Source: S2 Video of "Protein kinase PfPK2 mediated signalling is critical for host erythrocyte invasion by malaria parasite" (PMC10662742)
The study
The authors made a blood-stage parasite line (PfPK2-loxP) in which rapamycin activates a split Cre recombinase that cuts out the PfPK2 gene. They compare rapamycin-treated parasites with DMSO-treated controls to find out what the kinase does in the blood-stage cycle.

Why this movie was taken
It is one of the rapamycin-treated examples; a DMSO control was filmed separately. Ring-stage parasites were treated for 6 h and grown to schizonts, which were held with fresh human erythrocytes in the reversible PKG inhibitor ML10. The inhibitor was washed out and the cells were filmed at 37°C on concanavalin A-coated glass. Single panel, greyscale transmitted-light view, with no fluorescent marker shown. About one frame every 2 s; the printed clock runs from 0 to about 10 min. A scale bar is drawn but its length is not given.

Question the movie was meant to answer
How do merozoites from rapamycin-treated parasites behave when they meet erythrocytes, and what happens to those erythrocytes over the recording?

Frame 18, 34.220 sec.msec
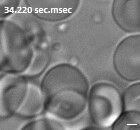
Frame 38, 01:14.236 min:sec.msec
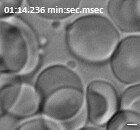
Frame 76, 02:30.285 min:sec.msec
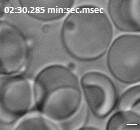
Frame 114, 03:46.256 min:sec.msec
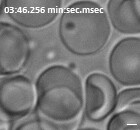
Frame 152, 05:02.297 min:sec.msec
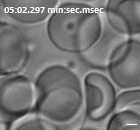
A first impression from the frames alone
A mark returns at the ring-like body's last position: the one candidate for silent entry. In the frames, a ring-like merozoite-sized body lies in this cell at 0:34 and 0:50. It is near the cell's far margin at 1:08 and then fades. A small dark mark appears in about the same part of the cell at 5:24 to 5:42, 6:00, 6:16, 6:34, 7:18, 8:16 to 8:50 and 9:24 to 9:46, although the cell tilts and focus changes. From established knowledge, a newly internalised parasite can look this faint in transmitted light. I infer two readings. Either one merozoite entered after the early puckering without provoking echinocytosis, or one stayed attached above or below the cell. If it entered, the brood was not uniformly blocked and this cell may not have lost PfPK2 function.

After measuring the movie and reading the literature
Faint spot where a malaria merozoite faded away
In one red cell in one film, a malaria parasite faded from view over the cell's margin within about ten seconds and a faint dark spot appeared nearby four minutes later, but the film cannot show whether it is the same parasite, or whether it got inside or stayed stuck outside.

The question is whether one merozoite from a rapamycin-treated schizont quietly entered the lower cell of the central pair. The tests that would decide it, three-dimensional imaging with membrane and DNA labels and follow-up for hours, cannot be run on this film. The test I could attempt, absence of the mark before arrival and during the gap, was inconclusive: the site already reads about 14% dark in frames 1-10 and the spot detector fires there and at 61-80. It also missed planted weak spots.

What is seen, in one cell of one film. A merozoite-sized body crosses the pair after egress and lies on the lower cell while that cell is strongly distorted, at frames 14-17. It slides over the cell as an out-of-focus ring, reaches the margin facing the cup-shaped cell by 32-34, and fades by 40, turning from bright-cored to dark-cored. A merozoite attached to the same pair keeps its contrast meanwhile. A faint dark spot emerges in the same sector at 161-165 and is visible in many later frames. It is darker than the mirror position in most late windows, but not at 230-245, and the left-right difference is small at 203-215. It moves with the host, yet wanders about 7 pixels within it.

What is inferred. The two are probably the same parasite. Entry and outside attachment are nearly even, about 38% and 35%. For entry, the fade lasts about the 10-11 s published for internalisation, and in the DMSO film a parasite scored as invaded also fades and returns with focus. Against it, sliding for half a minute after puckering is unusual, the body was out of focus, and no pit, vacuole, ring form or echinocytosis appears. In S3 and S4 one body each sits over a calm cell for minutes, though neither vanishes. A fold or another body remains possible, since the cell was changing shape as the spot emerged.

How it sits in print. Fig 4Ab is cropped from this pair; the ring and later a faint mark are visible, but arrows mark only the merozoite on the upper cell. That rapamycin treatment does not block every merozoite is already plotted, at about 40% invasion per attachment. Invasion without echinocytosis is ordinary: Weiss and colleagues saw echinocytosis after 73-92% of invasions, and a few entries when AMA1-RON2 binding was blocked. Loss of PfPK2 in this parasite is untested.

Conclusion: a real but ambiguous mark, and no new biology shown.

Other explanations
1. Merozoite stayed outside, above, below or between the overlapping cells, and faded at a contrast null (about 35%). For: bright-to-dark core change at 37-39; one body in S3 and one in S4 sit over or at the rim of calm cells without echinocytosis. Against: those two remained conspicuous, and the neighbouring merozoite kept its contrast. 
2. The ring left, and the mark is another body, or a fold or shadow of overlapping membranes (about 25%). For: four-minute gap; onset while the cell changes shape, frames 154-165; comparable dark readings at 1-10 and 61-80; no mark-specific signal at 203-215 or 230-245. Against: compact spot by eye in several focus states, with right-left difference in most late windows. 
3. Compression, repeats or splices (under 5%, included in rival 2): no duplicate frames; focus or stage jumps at about 164, 180, 183, 218, 265, 293, but the spot is seen on both sides of several. The mark does sharpen across the jump at 164-165, though it was already faintly visible at 161-163.

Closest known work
PMC4344246, Weiss et al. 2015 (opened), nearest: echinocytosis followed 72.7-91.9% of filmed invasions, so 8-27% lacked it; internalisation 10-11 s; a few RON2-peptide-treated and AMA1-knockdown merozoites penetrated but did not become rings. Same: entry without echinocytosis, and leaky entry with AMA1 function reduced. Differs: not PfPK2; entry was scored directly. 
PMC10662742 (opened): same film, residual invasion after RAP; lower-cell body not mentioned in the passages read. 
PMC4687929 (opened for echinocytosis passages): standard sequence only. 
PMC8206130 (title and abstract only): 3D light-sheet imaging of invasion. 
Left as new: only that one unannotated, unresolved body is visible in a film shown as failed entry.

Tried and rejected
Registration on the whole pair lost lock around frames 204-240 (scores about 0.45); replaced by lower-cell tracking (8 frames below 0.75). Simple dark-minimum detectors locked on to the cell rim; a check also marked frames 38-99 as dark at the rim and missed the mark in 159-179 and 281-301, so its output was discarded, including its slopes. The isolated-spot detector failed its own planted test at realistic strengths and fires before arrival; it is kept only for the positions in its hits. Its bright-spot output did not recover the visible ring at frames 33-39. No sensitive test of the gap was achieved.

